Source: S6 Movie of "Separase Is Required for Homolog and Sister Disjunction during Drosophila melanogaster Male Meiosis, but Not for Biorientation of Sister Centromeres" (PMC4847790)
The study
In Drosophila males, homologous chromosomes are held in pairs (bivalents) by an alternative system without recombination. The authors deplete subunits of the separase complex (separase is a protease that cleaves cohesin) specifically in spermatocytes and follow the meiotic divisions in fixed and live testis preparations.

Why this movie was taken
It is the depletion counterpart of a control movie of the first meiotic division. Spermatocytes express cid-EGFP (green, centromeres) and His2Av-mRFP (histone, chromatin; shown in magenta), and the separase complex subunit THR is depleted by transgenic RNAi. Cysts were released from dissected testes into culture medium and filmed by spinning disc confocal microscopy. Single panel; stacks of 30 planes 1 µm apart, one per minute; the printed clock runs from 0 to 88 min. The authors place the start at nuclear envelope breakdown. The four chromosome pairs are XY, 2nd, 3rd and the small 4th. Scale bar 5 µm.

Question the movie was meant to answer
How do chromosomes and centromeres behave during the first meiotic division when THR is depleted?

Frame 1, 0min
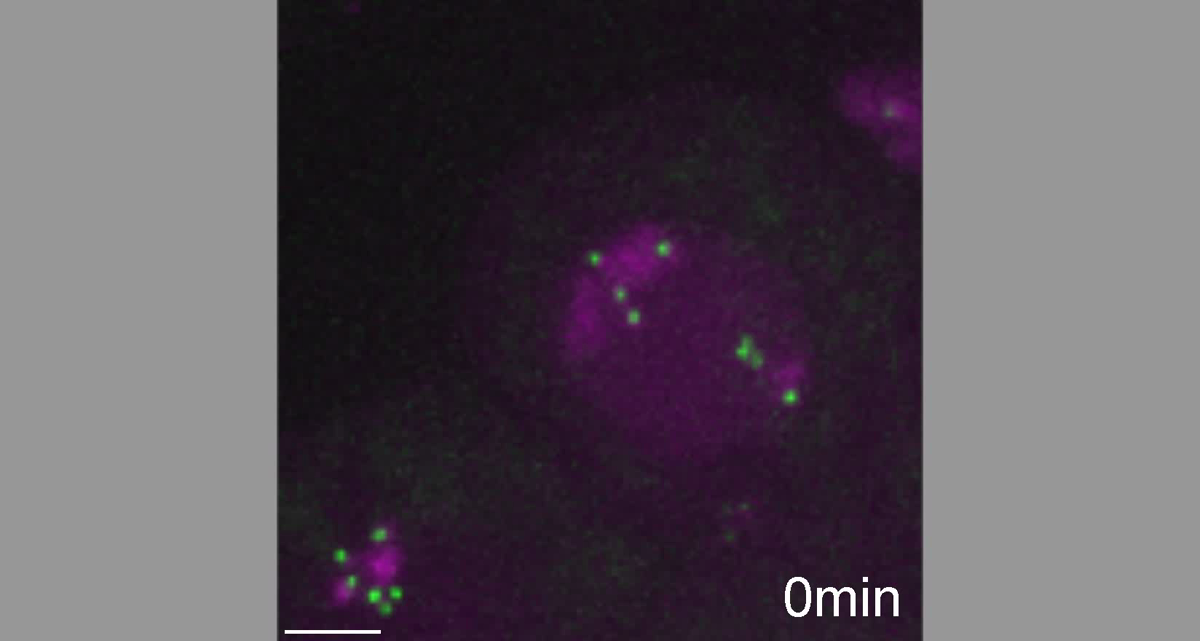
This is a primary spermatocyte entering meiosis I, a division meant to pull each homologous pair apart while sister centromeres stay together. Drosophila males make no crossovers; other work shows that proteins such as MNM and SNM hold the homologs together instead. At anaphase onset the APC/C normally triggers securin destruction, freeing separase, which needs THR to function. Separase cleaves the kleisin subunit of cohesin, but whether it also releases this alternative homolog linkage is less obvious. Depleting THR tests that: if separase is required, spindle forces should act on bivalents that cannot come apart.

The central cell is still at the very start. His2Av-mRFP fills a large round nuclear area with a diffuse haze, and the chromatin lies in loosely condensed, separate territories near its edge, as expected around nuclear envelope breakdown. Cid-EGFP marks about eight centromeres, four near the larger territories and roughly four on the opposite side, three of them crowded together. Eight fits four bivalents with two homologs each, sister centromeres being unresolved; the crowded spots make the count approximate. The homologous centromeres are not all tightly paired, which is compatible with linkage elsewhere along the chromosomes. The neighbour at the lower left has more compact, gathered chromatin, so it is probably further into division. No THR effect is evident yet.

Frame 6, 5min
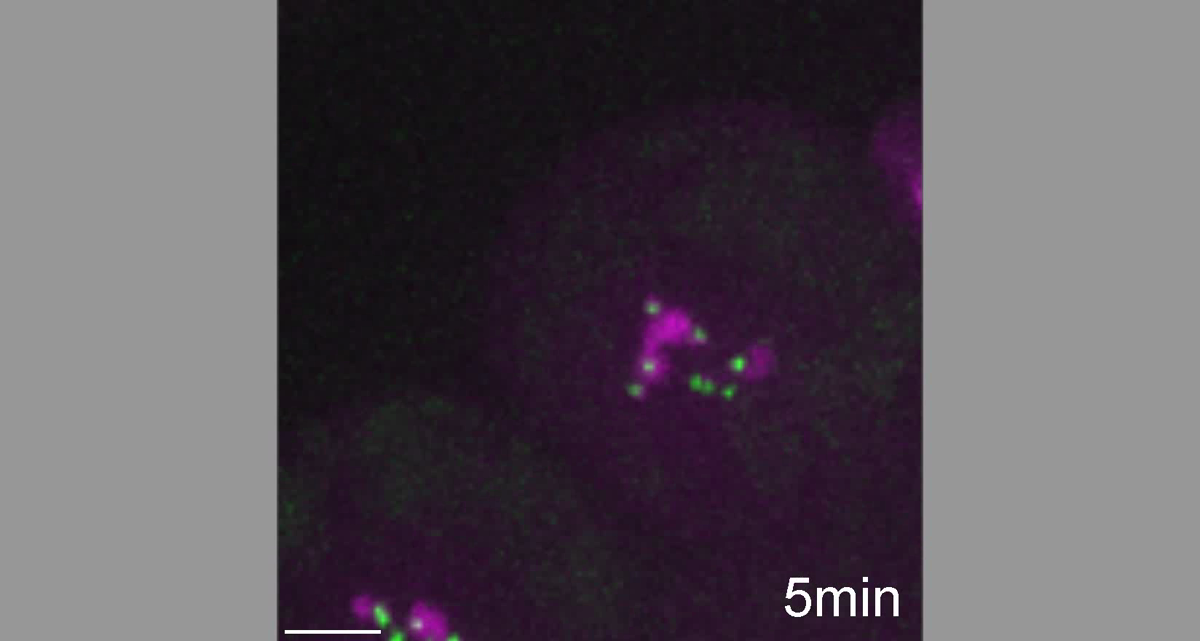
The spermatocyte has lost its nuclear compartment and is gathering its bivalents into one group. Over the first two to three minutes the round His2Av-mRFP haze fades and the faint signal evens out across the cell, as expected when unbound histone escapes through a permeabilised envelope. The chromatin meanwhile becomes smaller and brighter, so condensation is continuing.

The main chromatin mass and the opposite small territory were about 10 µm apart and are now roughly 5 µm apart. The far centromeres move inward steadily, and from 2 min the cid-EGFP signal beside the small territory sits on its inward side, ahead of its chromatin. That leading position suggests microtubules pulling on kinetochores, though the spindle is unlabelled and nuclear collapse could contribute.

About eight centromeres remain resolvable, still unaligned, so this looks like prometaphase congression. It needs no cohesin cleavage, so THR depletion would not be expected to matter yet, and nothing here looks abnormal.

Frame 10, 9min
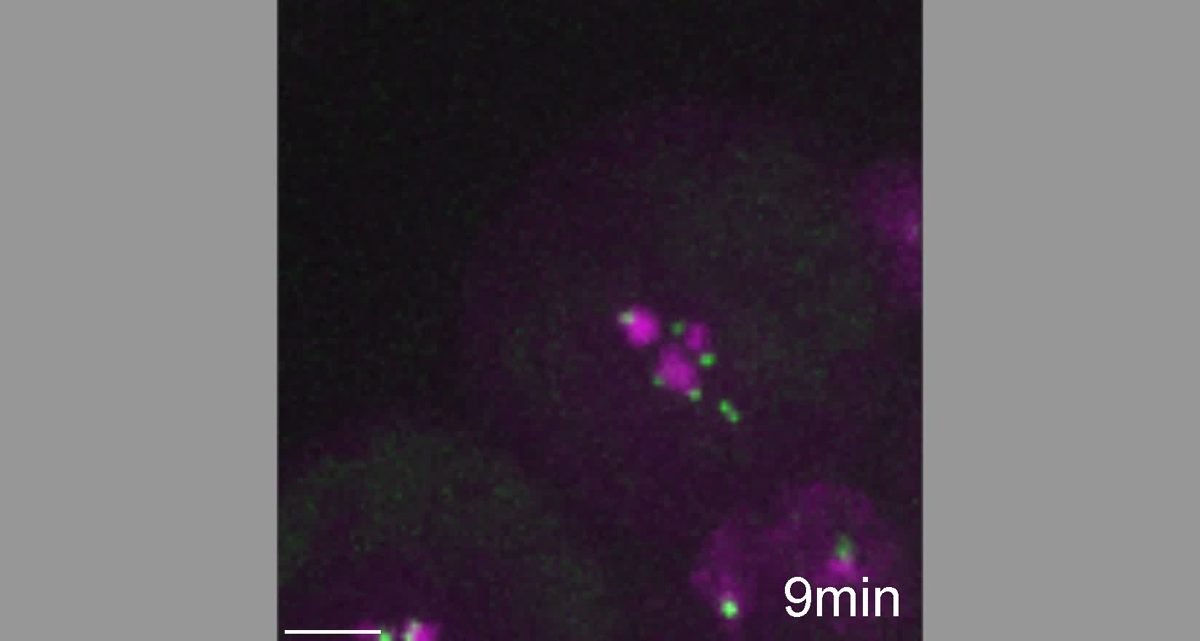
The spermatocyte is in prometaphase, with its bivalents now moving as separate units. The main chromatin mass, joined by a bridge until about 8 min, resolves at 9 min into two large bodies about 3 µm apart. These are probably two large bivalents that had lain together, not homologs separating, because each keeps its own centromere signal.

The smaller body has closed in and now has a cid-EGFP spot on either side, as expected if its two kinetochores are being drawn toward opposite poles. Two close spots with almost no visible His2Av-mRFP, lying at the end of the group, fit the tiny 4th bivalent. All four pairs can therefore be provisionally identified.

The outermost large bivalent moves away between 8 and 9 min with its centromere signal at the leading tip. At 8 min both its centromeres faced that side, so both may be pulled toward one pole, a common and correctable early attachment. The bivalents are not yet aligned, and no THR defect is evident.

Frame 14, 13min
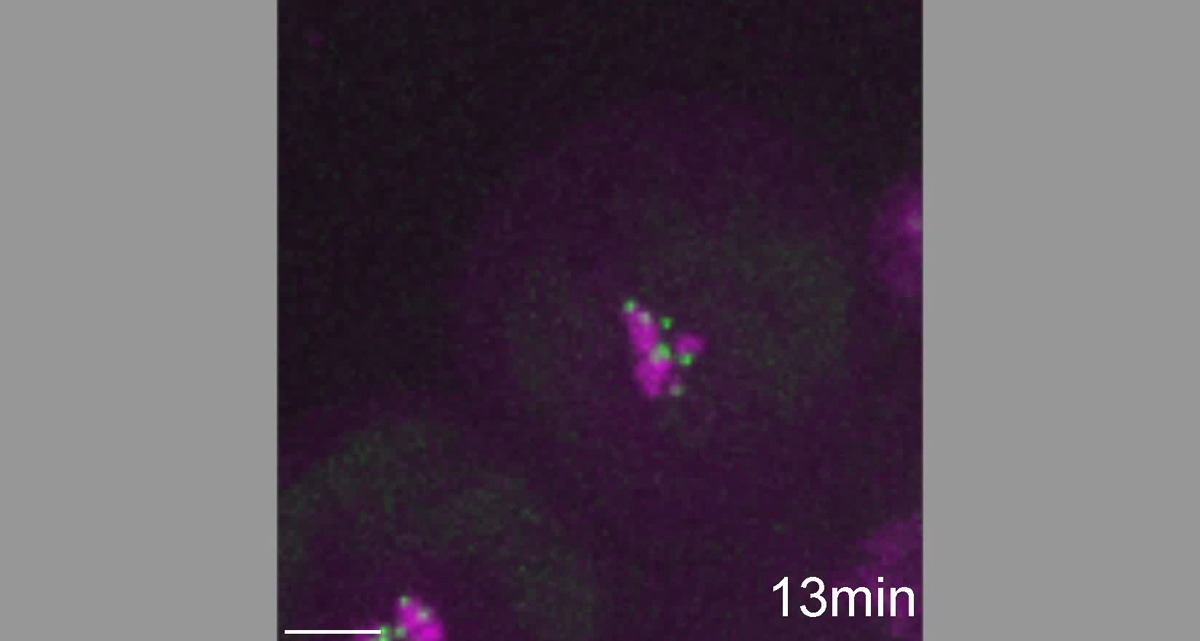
The spermatocyte is converting its scattered attachments into tension-bearing ones and drawing the bivalents together. By 10 min the outermost large bivalent has elongated, with a cid-EGFP spot at each end about 3 µm apart, and it keeps this shape through 12 min. Its homologous kinetochores are therefore probably pulled toward opposite poles while the homolog linkage resists. If both centromeres did face one pole, as I suggested at 9 min, that attachment was corrected within about a minute.

The two spots assigned to the 4th bivalent move from under 1 µm to about 2 µm apart at 10–11 min, and by 12 min no spot lies far out. This fits a small bivalent stretched and then pulled back, though crowding makes the spots hard to follow individually.

From 10 to 13 min the group shortens from roughly 10 to 5 µm, and the two large bivalents come into contact: congression rather than separation. Such tension precedes separase activation, so no THR effect is evident yet.

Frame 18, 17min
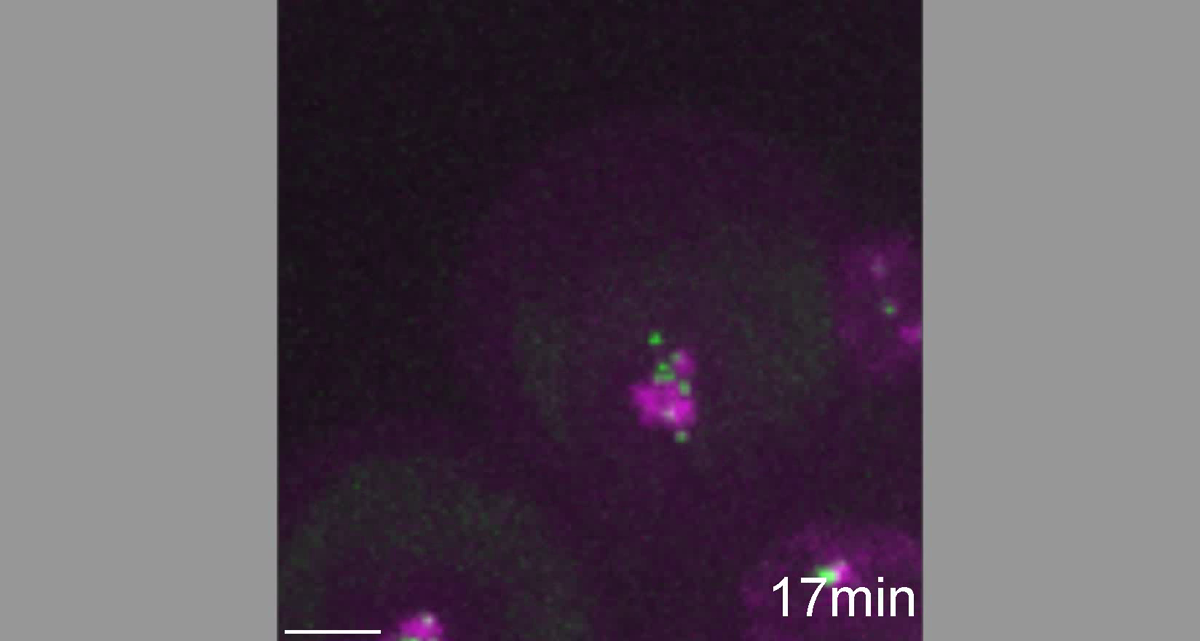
The bivalents are holding together as one compact group while their centromeres keep shifting, so the cell is still in late prometaphase, approaching metaphase. At 14 min the large bivalent that had been stretched has pulled in and rounded up against its partner. At 15–16 min the two separate slightly, then press together again by 17 min. This suggests spindle pulling and homolog linkage are in balance.

The lower large bivalent has a cid-EGFP spot on each side about 2.5 µm apart at 15–16 min, and the small one also has spots at both ends. Both are consistent with homologous kinetochores attached to opposite poles. Between 16 and 17 min one nearly chromatin-free spot moves out, to about 1.5 µm from its nearest neighbour. It is probably a 4th-chromosome centromere under renewed pull, although crowding hides its partner.

No homologs have visibly parted, and no ordered plate is clear. A missing anaphase at this stage cannot yet be blamed on THR loss.

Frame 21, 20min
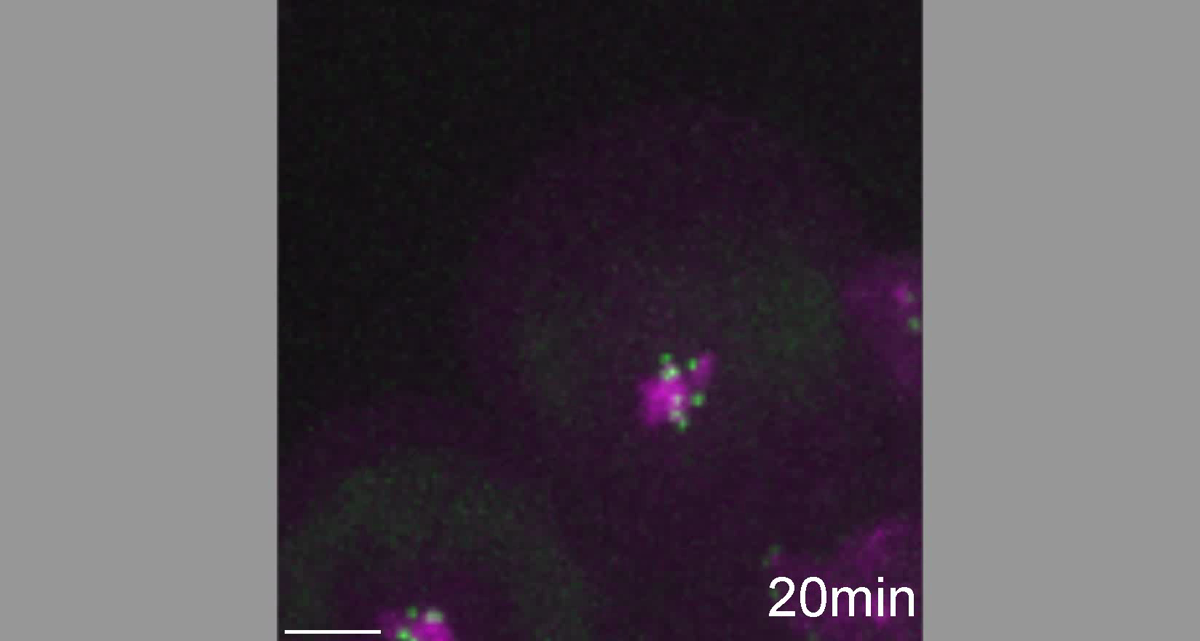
The spermatocyte is probably settling into metaphase, with its bivalents drawn into one cluster and most homologous centromeres now facing opposite ways. The outlying cid-EGFP spot, provisionally the 4th, is back beside the chromatin by 18 min, so the span between the outermost centromeres falls from about 5 to 3.5 µm and stays short. Its quick return fits a linkage that still holds, although congression forces could also have carried it back.

By 19–20 min the centromeres form two loose sets about 2 µm apart, with three or four resolvable spots in each. That approaches the 4:4 pattern expected when all four bivalents are bioriented, but individual partners cannot be traced. His2Av-mRFP chromatin lies between the sets and bulges to both sides, probably as chromosome arms trailing from the spindle axis.

The two sets do not move steadily apart, so anaphase has not begun. This cell is now presumably at the stage where separase would soon be needed; only a prolonged hold or failed separation would reveal THR loss.

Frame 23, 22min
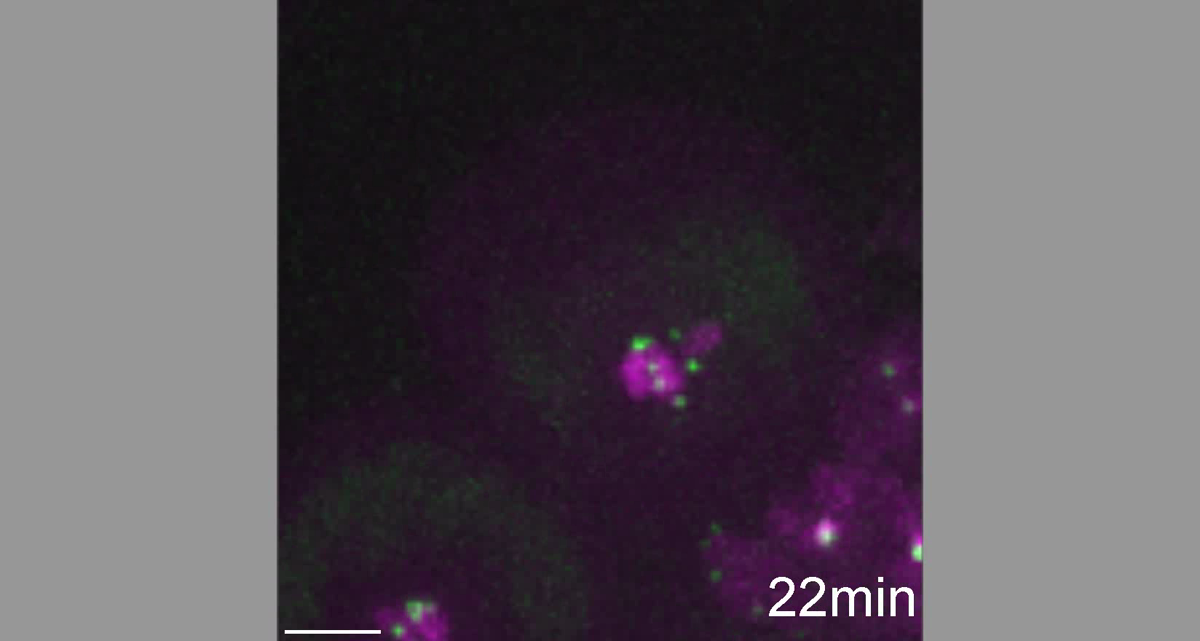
The spermatocyte is still holding its bivalents under tension, and its smaller bivalent can now be seen more clearly. Its chromatin stands out from the main mass from 21 min and looks almost detached by 22 min. Two cid-EGFP spots about 2 µm apart lie on the inner side of this body, and the line between them runs roughly parallel to the line joining the outermost centromeres of the large group. If they belong to it, this is a bioriented bivalent at the spindle's edge, its homologous centromeres drawn toward opposite poles while the arms project sideways.

This supports the earlier inference that the bulging chromatin is arms lying off the spindle axis. The gap therefore probably separates two bivalents, not two homologs. The large bivalents remain one compact mass, with two close spots within it, and the outermost centromeres stay about 3.5 µm apart. Anaphase has not started, and this short hold does not yet show a THR effect.

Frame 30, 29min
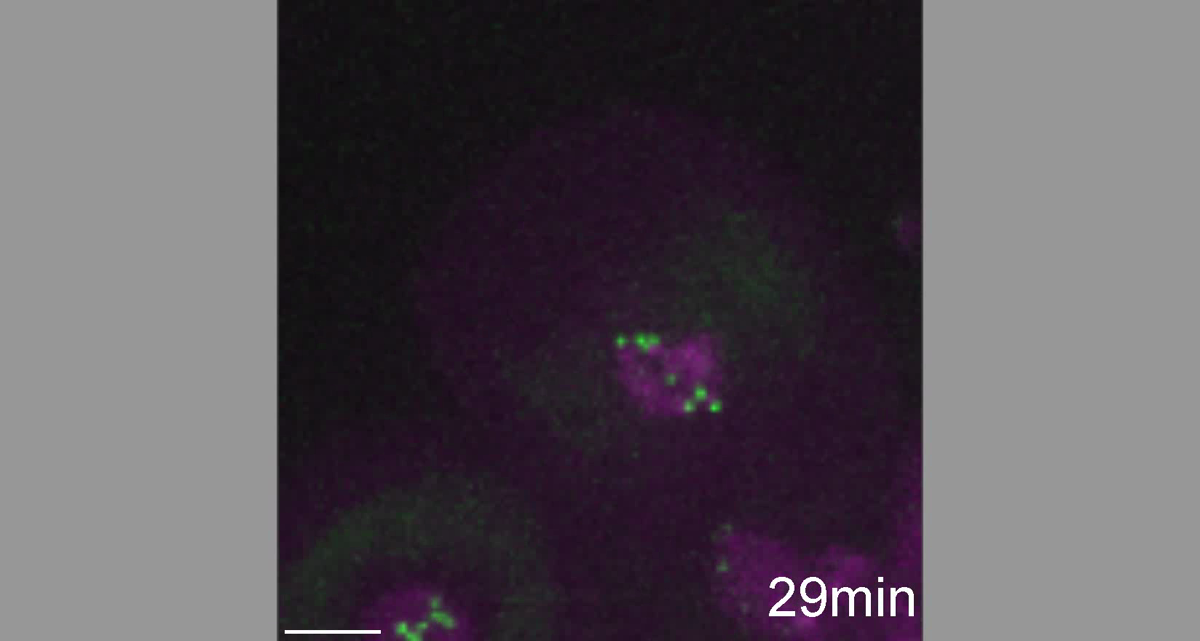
The spermatocyte is probably attempting anaphase I: its centromeres are being drawn to opposite sides, but the chromatin between them does not part. Through 24 min the outermost cid-EGFP spots stay about 3.5 µm apart. By 26 min the span is nearly 6 µm, and it then holds at about 6–6.5 µm. By 29 min three or four spots cap one side and three the other, with one nearer the middle, close to a 4:4 division of homologous centromeres. The two spots assigned to the smaller bivalent at 22 min appear to join opposite groups, supporting its biorientation.

A stretch that stalls suggests spindle force working against a surviving homolog linkage, the first behaviour here that fits THR loss, though a strongly stretched metaphase is not yet excluded. His2Av-mRFP chromatin bridges the sets as one body, growing broader and fainter from 27 min, perhaps through early decondensation, although bleaching or focus could contribute. Sister centromeres are not visibly splitting.

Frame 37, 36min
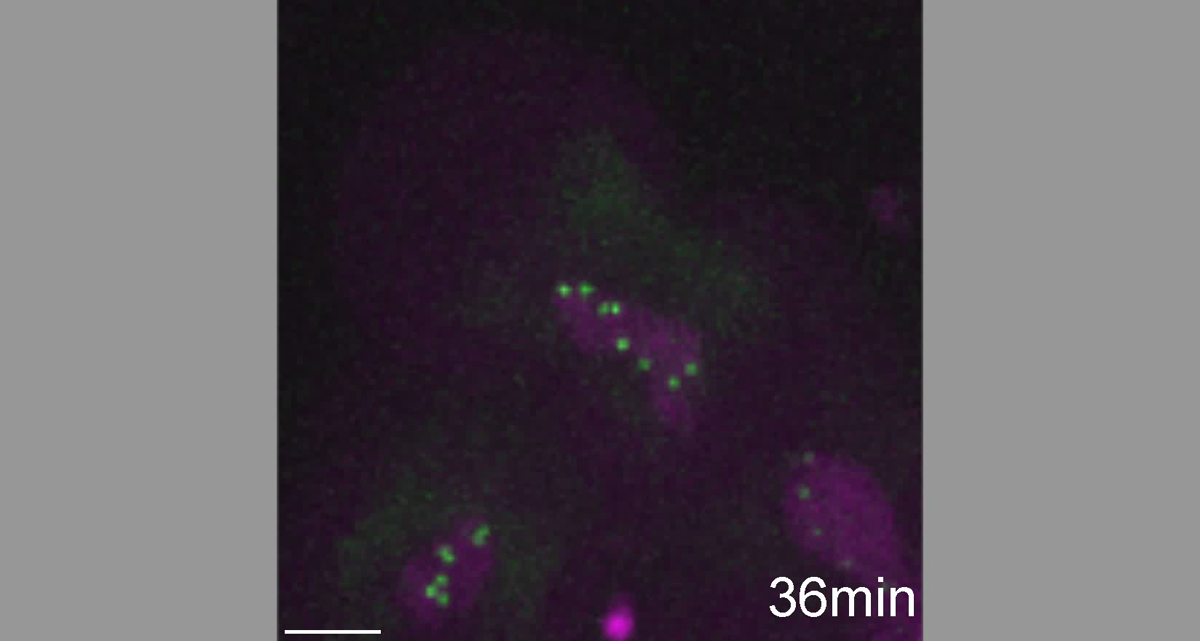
The spermatocyte now appears to be leaving meiosis I with its homologs unseparated. Its outline, still convex at 29 min, dents on one side by 31–32 min, facing the middle of the chromatin, and by 36 min a deep notch separates two lobes. This is most likely a cleavage furrow forming across the spindle axis. Furrowing normally follows APC/C activation, so it argues against the stretched metaphase I left open at 29 min: cell-cycle exit seems to proceed while chromosome release fails, as expected if THR loss disables separase. In the control movie, by contrast, two clean chromatin sets lie far apart before any deep furrow forms.

His2Av-mRFP chromatin stays continuous, drawn into a longer, diffuse strand under the furrow. The outermost cid-EGFP spots stay about 6 µm apart to 32 min and part to about 8 µm only as the furrow deepens, so spindle elongation, squeezing by the furrow or both may be stretching the mass. The near 4:4 caps break up from 32 min, and by 36 min about eight centromeres are strung along the chromatin, the inner ones probably held or drawn back by linked homologs. The count of about eight gives no sign of sister centromeres splitting.

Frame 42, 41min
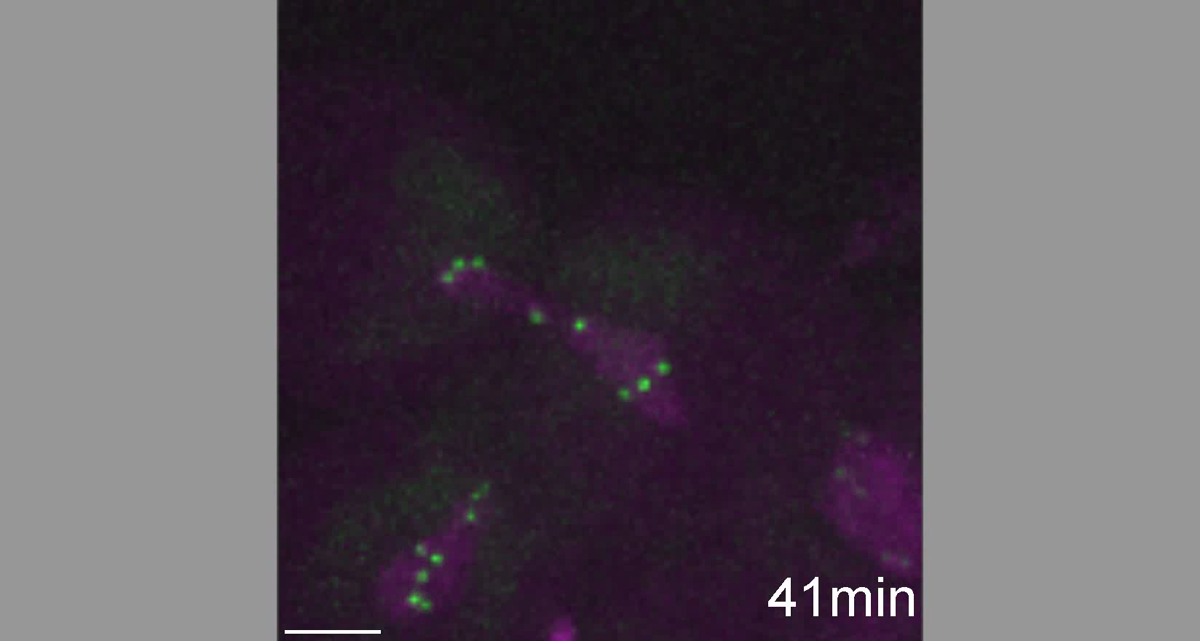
The spermatocyte is dividing its cytoplasm across chromosomes that remain connected. The cleft between the two lobes deepens, while the His2Av-mRFP chromatin is drawn into a thin bridge beneath it, with much more chromatin left in one lobe than the other. The outermost cid-EGFP spots separate from about 8 to 12 µm. Chromatin lying in the furrow's path is probably being squeezed into the two lobes as well as pulled: in the companion THR-depletion movie with labelled tubulin, the furrow and the midzone microtubules close directly onto unseparated chromatin. Here the spindle is unlabelled, so constriction, poleward pulling and movement of the daughter lobes cannot be told apart.

The eight centromeres sort into three at each end and two within the bridge. The middle two part from about 1 to over 2 µm between 38 and 41 min, as expected of homologous centromeres drawn apart while their chromosomes stay linked, though their pairing is inferred.

The lower-left neighbour stretches its chromatin and centromeres similarly, so the failure probably isn't one cell's accident. It fits blocked homolog release after THR loss, with furrowing proceeding regardless; still eight spots, sister centromeres have not visibly split.

